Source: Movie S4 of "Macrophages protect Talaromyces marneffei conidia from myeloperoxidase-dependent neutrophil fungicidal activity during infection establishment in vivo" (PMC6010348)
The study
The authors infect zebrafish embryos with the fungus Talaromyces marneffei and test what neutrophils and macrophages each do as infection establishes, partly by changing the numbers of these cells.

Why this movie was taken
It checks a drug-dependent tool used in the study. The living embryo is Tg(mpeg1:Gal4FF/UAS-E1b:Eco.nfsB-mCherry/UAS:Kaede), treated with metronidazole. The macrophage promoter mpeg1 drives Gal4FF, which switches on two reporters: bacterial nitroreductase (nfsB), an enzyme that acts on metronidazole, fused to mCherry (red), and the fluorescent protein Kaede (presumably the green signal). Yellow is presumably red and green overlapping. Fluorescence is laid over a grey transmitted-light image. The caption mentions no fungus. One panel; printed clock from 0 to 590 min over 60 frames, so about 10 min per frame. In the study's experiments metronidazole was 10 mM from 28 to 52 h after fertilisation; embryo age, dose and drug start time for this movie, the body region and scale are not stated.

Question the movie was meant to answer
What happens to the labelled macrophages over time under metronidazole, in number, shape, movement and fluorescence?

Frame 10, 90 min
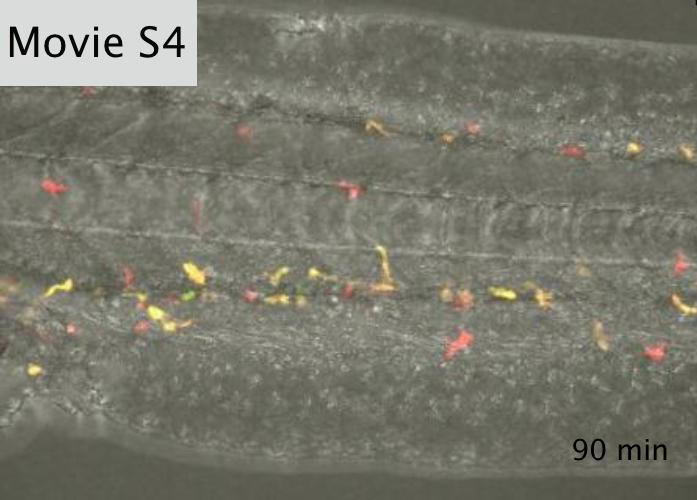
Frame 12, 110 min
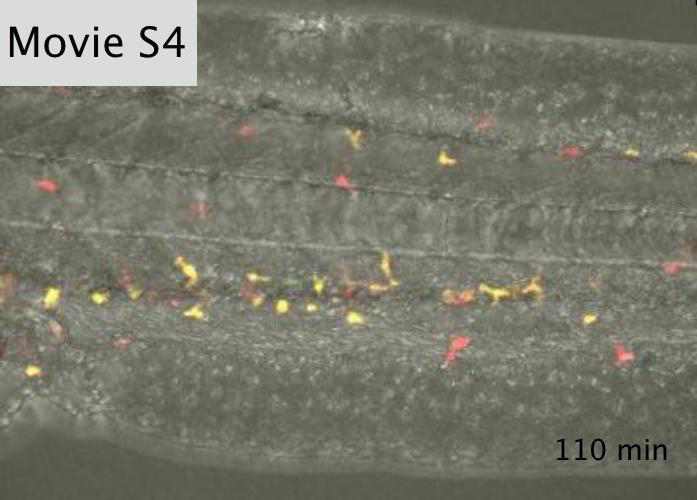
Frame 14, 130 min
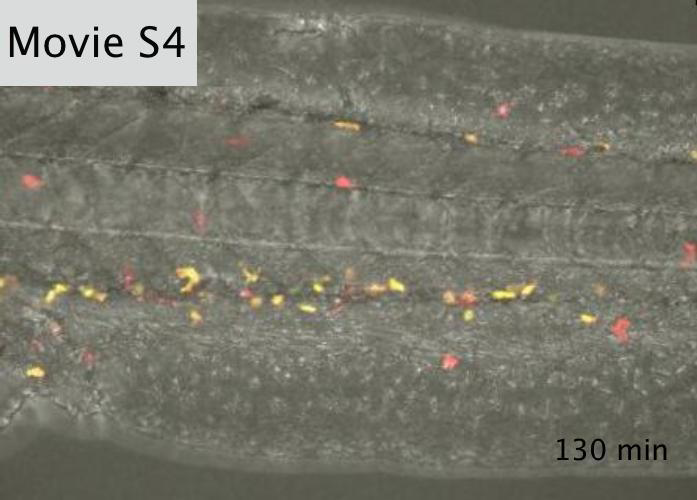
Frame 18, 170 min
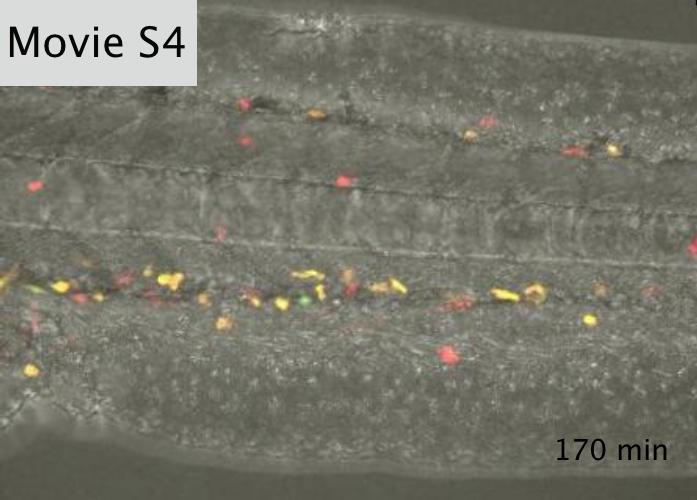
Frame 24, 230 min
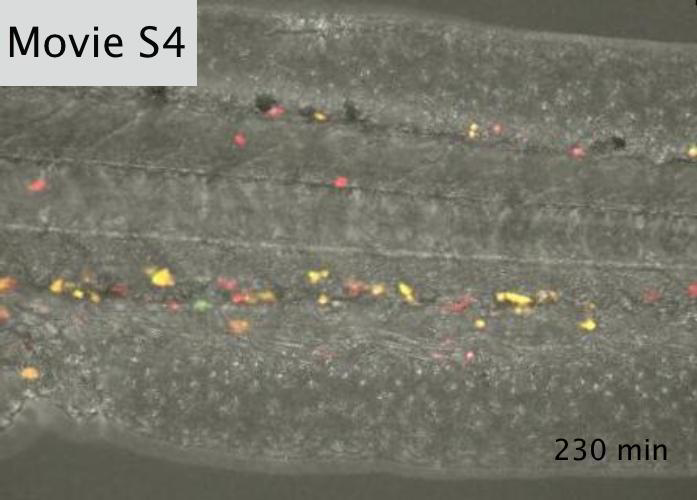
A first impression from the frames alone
Macrophages stop crawling long before they break up. Frames: after about 100 min of crawling and reversible rounding, cells shorten and hold position from about 110 to 130 min. The mCherry-only cell at the dorsal notochord boundary stays fixed and bright for over two hours before it pales and goes by 260 min. The largest double-labelled cell is nearly fixed for well over an hour before it is lost between 300 and 310 min. Known: in other work, metronidazole products damage DNA in nitroreductase-positive cells. Inference: sublethal damage may disable energy supply, adhesion or actin control first, so reporter-positive macrophages could be present but not functioning. Infection studies that score depletion by cell number would then misjudge when macrophage function is lost.

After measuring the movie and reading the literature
Many drug-poisoned macrophages freeze before they vanish
In one zebrafish embryo, many macrophages carrying a drug-activated toxin system stopped crawling and then stayed in place, still brightly labelled, for an hour or more before their signal broke up or disappeared, but no matched untreated movie shows that the drug is what stopped them.

The test that would settle the cause, matched untreated and nitroreductase-negative siblings, does not exist among the paper's movies. What can be judged is the order of events in one embryo.

That order is real. Macrophages crawl at first: at frames 1-9 only 0 to 3 of 33-38 labelled objects stay within 8 px for the next hour. At frame 17 (160 min) 12 of 34 do, against 1 of 68 at shifted positions. Median movement falls from about 9 to under 2 px per 10 min, and equal discs in place of cells give the same trend. Yet labelled area is still 70% of its start at 230 min and reaches half only near 270-300 min.

Following each object at frame 17, 25 were isolated enough to trust. Fourteen had moved at least 20 px, then held position for at least an hour before their track ended; eight of the 25 held for 40 min or less. Stops are not synchronous: eight of the fourteen fall at 110-150 min, four earlier, two later. Four cells were also checked by eye. The red cell at the notochord boundary rounds, sits at steady brightness for about two hours, pales and is gone at 260 min. A ventral red cell rounds at 120-140 min and fragments at 220. The largest yellow cell stops only near 190-200 min and is lost by 310.

The likeliest cause, by inference, is that loss of crawling is an early stage of nitroreductase-driven death (0.65). A general slowing under imaging is the main rival (0.22), and one measurement favours it: drug-free macrophages in Movie S3 also slow, their 10-min overlap rising from 0.02 to about 0.3. They go on moving and are gathering at spores, so that comparison is weak in both directions. Late elongated red shapes may be crawling survivors.

That the damage is sublethal, that energy, adhesion or actin fails first, or that stilled cells cannot take up spores is untested. The paper's own infections follow 24 h of drug, so an hours-long still phase hardly affects them.

The paper cites the movie only for ablation; Fig 6 and S9 Fig show end points. The nearest work I opened, PMC8457844, already shows mitochondrial damage before visible loss in nitroreductase-positive neurons. What is left as new is narrow: in macrophages, crawling goes before the cells do, in a counted subset of one embryo.

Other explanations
1. Imaging, mounting, anaesthetic or time in the dish slows macrophages, and the drug kills them later: about 0.22. For: no matched control; 8 of 14 movers stop in one 40-min window; in drug-free S3 macrophage 10-min overlap rises from 0.02 to about 0.3 and the median 10-min step falls from 39.7 to 13-26 px. Against: in S3 the frame-to-frame step then stays steady at about 3-4 px to the end, without arrest, and macrophages there gather at spores. Another line, scale and infection, so weak either way. Large displacements of labelled bodies after 300 min may be passive debris and do not rescue the control. Level grey-channel change shows no global stop but may be largely noise.
2. Cells pause to engulf dying neighbours: about 0.07. For: the large yellow cell brightens from about 56 to 70. Against: isolated red cells also stop.
3. Metronidazole acts without nitroreductase: about 0.05. 10 mM is reported deleterious on prolonged use (abstract only). Not separable here.
4. Tracking artefact: about 0.01. Disc control, shifted-position chance level and hand-checked cells speak against it.

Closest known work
Nearest, opened (passages): PMC8457844, nitroreductase plus metronidazole in zebrafish dopamine neurons; mitochondrial DNA damage and fewer, slower mitochondria in morphologically intact neurons before loss. Same: dysfunction precedes loss with the same tool. Differs: neurons and organelles, not crawling.
PMC4109997, opened (passages): nitroreductase sensory neurons; death apparent at 3-4 h, debris engulfed from 4-5 h. Same: hours-scale course and clearance. Differs: cells that do not migrate.
PMC13474575, opened (passages): tests apoptosis, necroptosis and parthanatos after nitroreductase ablation. Differs: no macrophage motility in the passages seen.
PMC10417516, abstract only: prolonged 10 mM metronidazole is deleterious; bears on rival 3.
Left as new: only the order, crawling lost before labelled macrophages are lost, with a lag of an hour or more in a subset of cells. Eight searches found no paper reporting it, but they cover titles and abstracts of open papers only.

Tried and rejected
Drift, focus and duplicated frames rejected as causes. Shrinkage rejected by equal discs. Synchronous arrest claimed in the first draft and dropped after counting. A sharp population-wide rounding is not claimed: median eccentricity changes little. Drug-free S3 was tried as a control and turned out ambiguous, since its macrophages slow too. Green-only cells as an internal control: the lower-left one also stays put from about frame 22 to 36, but its nitroreductase content is unknown. Elongated red shapes at frames 48-49 could be late motile macrophages, which would speak against universal arrest; they could not be tracked. Grey-channel change is not proof of circulation. Tracks in the crowded band can swap identity.

